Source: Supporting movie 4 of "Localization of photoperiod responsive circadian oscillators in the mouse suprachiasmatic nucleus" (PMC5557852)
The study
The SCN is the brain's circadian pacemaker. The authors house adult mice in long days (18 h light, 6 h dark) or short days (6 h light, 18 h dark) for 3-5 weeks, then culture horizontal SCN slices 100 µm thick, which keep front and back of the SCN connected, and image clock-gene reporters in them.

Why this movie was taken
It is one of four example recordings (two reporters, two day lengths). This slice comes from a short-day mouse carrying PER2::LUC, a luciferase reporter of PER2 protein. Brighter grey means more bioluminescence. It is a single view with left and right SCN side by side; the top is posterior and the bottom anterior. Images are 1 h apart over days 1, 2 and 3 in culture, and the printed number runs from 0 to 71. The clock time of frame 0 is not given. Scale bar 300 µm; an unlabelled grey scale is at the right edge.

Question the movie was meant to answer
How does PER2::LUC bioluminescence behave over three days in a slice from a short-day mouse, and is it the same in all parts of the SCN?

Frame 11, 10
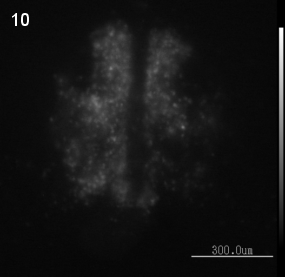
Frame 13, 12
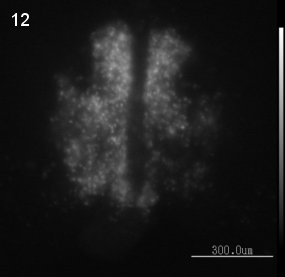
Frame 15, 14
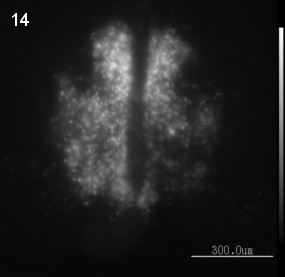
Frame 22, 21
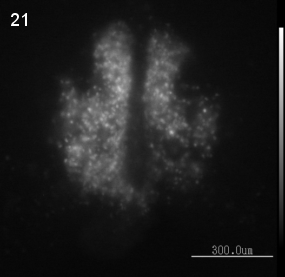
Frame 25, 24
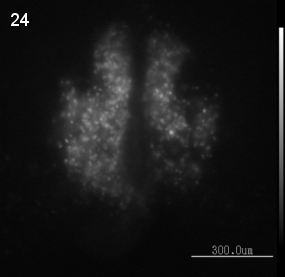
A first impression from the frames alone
A compact anterior midline cluster cycles with the distant posterior ends rather than with its neighbours. The small right cluster appears at about hours 10-20, 32-44 and 56-70 and nearly vanishes in between. It rises and fades with the posterior ends at the opposite end of the slice, while the right anterior cells next to it stay sparse and turn hours later. A simple back-to-front wave does not predict this. The cluster is also hazier than the surrounding points and has a strong swing. It could be the front end of a medial early strip, a separate population near the ventricle (non-SCN neurons, astrocytes or ependymal cells), or cells lying deeper in the slice. The identity is a guess.

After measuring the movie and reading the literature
Front-tip clock cells peak ahead of some neighbours
In one slice of the mouse brain's body clock, a small cluster at the front midline glows in step with the far back end and about two hours ahead of the cells to its side; it is probably the known finger-like front extension of the nucleus, already mapped but not discussed in the source paper, and its lead is clear in only 4 of the 7 such clusters measured.

What cannot be tested comes first: no stain of this slice is available, nothing was cut, and there is one slice per condition. Cell identity and any coupling to the posterior SCN stay open.

The first reader saw a small paired glow at the front midline that brightens with the far posterior ends. For the right cluster the pixels bear this out in 3 of 3 cycles. It peaks at hours 15.4, 38.9 and 62.7, within an hour of the posterior ends. By cosine fit it differs from them by 0.16 h and leads the lateral right anterior cells by 2.3 h. It stands 32-54 grey levels above its flanks at peak and nearly vanishes at trough, so it is not stray light.

Several measurements cut this down. The left cluster has nearly the same phase, but leads its own anterior neighbours by only 0.4 h, so much of the contrast comes from the sparse, late right anterior SCN. The cluster is not hazier than most SCN tissue. The medial edges along the ventricle are early too, so it looks like the front end of an early medial strip.

Midline cells sit at the same place in all three other movies. A lead above 1 h with an interval excluding zero holds for 4 of 7 clusters over the four movies: this right one, the right one in long-day Per1-luc, and both in short-day Per1-luc. In long-day PER2::LUC and on the left of long-day Per1-luc it vanishes once diffuse light is removed. The match with the posterior end is looser still: from 1.5 h early to 2.3 h late. Two early groups explain it better than a special link across the nucleus.

The likeliest identity is anatomical. The authors' Fig. 3 outlines an anteromedial SCN tail here, rhythmic and early, and the schematic leaves it unnamed. The text does not discuss it, and the polygon used in Figs 4-7 cuts it off. PMC8174031 describes an AVP-rich rostral prong of matching width and position. AVP identity is inference; a preoptic neighbour is the main rival. Against a general early tip, PMC8431825 reports the rostral aspect of PER2::LUC horizontal slices as delayed, without singling out the prong in the passages I read.

So the feature is real here, is already plotted in the source paper for one condition, and has a known anatomical name. What is left as new is small: a measured lead in the short-day slices. Phase maps of the tail in all five slices per group, with AVP staining, would settle it.

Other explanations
1. Non-SCN preoptic oscillator (anteroventral periventricular, median preoptic or OVLT), about 20%. For: lies in front of the main nucleus; in Per1-luc LD6:18 loose strands run forward and do not share the posterior phase (+1.7, +2.3 h); OVLT is rhythmic (PMC6972491). Against: the stain-based outline includes the tail in Per1-luc LD18:6.
2. Ependyma or astrocytes, about 5%. Against: discrete cell-size points in movies 1 and 2, normal texture here; no marker, so not excluded.
3. Scattered light, <3%. Against: locally bounded excess; the halo below is dim (mean 6 grey levels) and later, 16.8 h.
4. Choice of comparison and tissue depth: the right anterior SCN is sparse and late in this slice, so the right cluster looks isolated and strongly early. Very likely inflates the contrast: on the left the gap to the anterior SCN is only 0.4 h. It does not explain the cluster's own phase, which is shared by its left mate (16.0 versus 15.7 h).

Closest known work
Nearest: PMC5557852 (source, opened): same clusters mapped in Fig. 3 for Per1-luc long day; no text or statistics on them, no short-day or PER2::LUC map of the tip.
PMC8174031 (opened in passages): AVP rostral prong, same place and width, fixed tissue; no phase recording.
PMC8431825 (opened in passages): PER2::LUC horizontal slices and the rostral projection; says the caudal area is about 5 h advanced and the rostral aspect about 5 h delayed, the opposite of an early tip, though the passages read do not single out the prong and I did not view its maps.
PMC3017566 (opened in passages): PER2::LUC coronal slices; caudal early, late node in rostral SCN, but also early dorsal and ventral rostral regions.
PMC9578605 (opened in passages): rat horizontal slices; caudal and medial early, rostral late; no early tip in the passages read.
PMC6972491 (opened in passages): OVLT clock, a different structure.
Left as new: a measured lead of the anterior midline group in PER2::LUC short day (right cluster) and Per1-luc short day (both), one slice each.

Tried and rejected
Halo (local flanks and local contrast: rejected here). Drift (registration: small). Haze (texture index: not supported). A special tie to the posterior end (2 of 5 other clusters compatible: not supported). An isolated early island (medial edges also early). A general tip lead over the anterior SCN (4 of 7 clusters clear; the Per1-luc long-day left and PER2::LUC long-day leads vanish with local contrast). Per1-luc LD18:6 was fitted over hours 4-51 only, as the picture shifts after about hour 52. Not possible here: stains, cuts, more slices per condition.

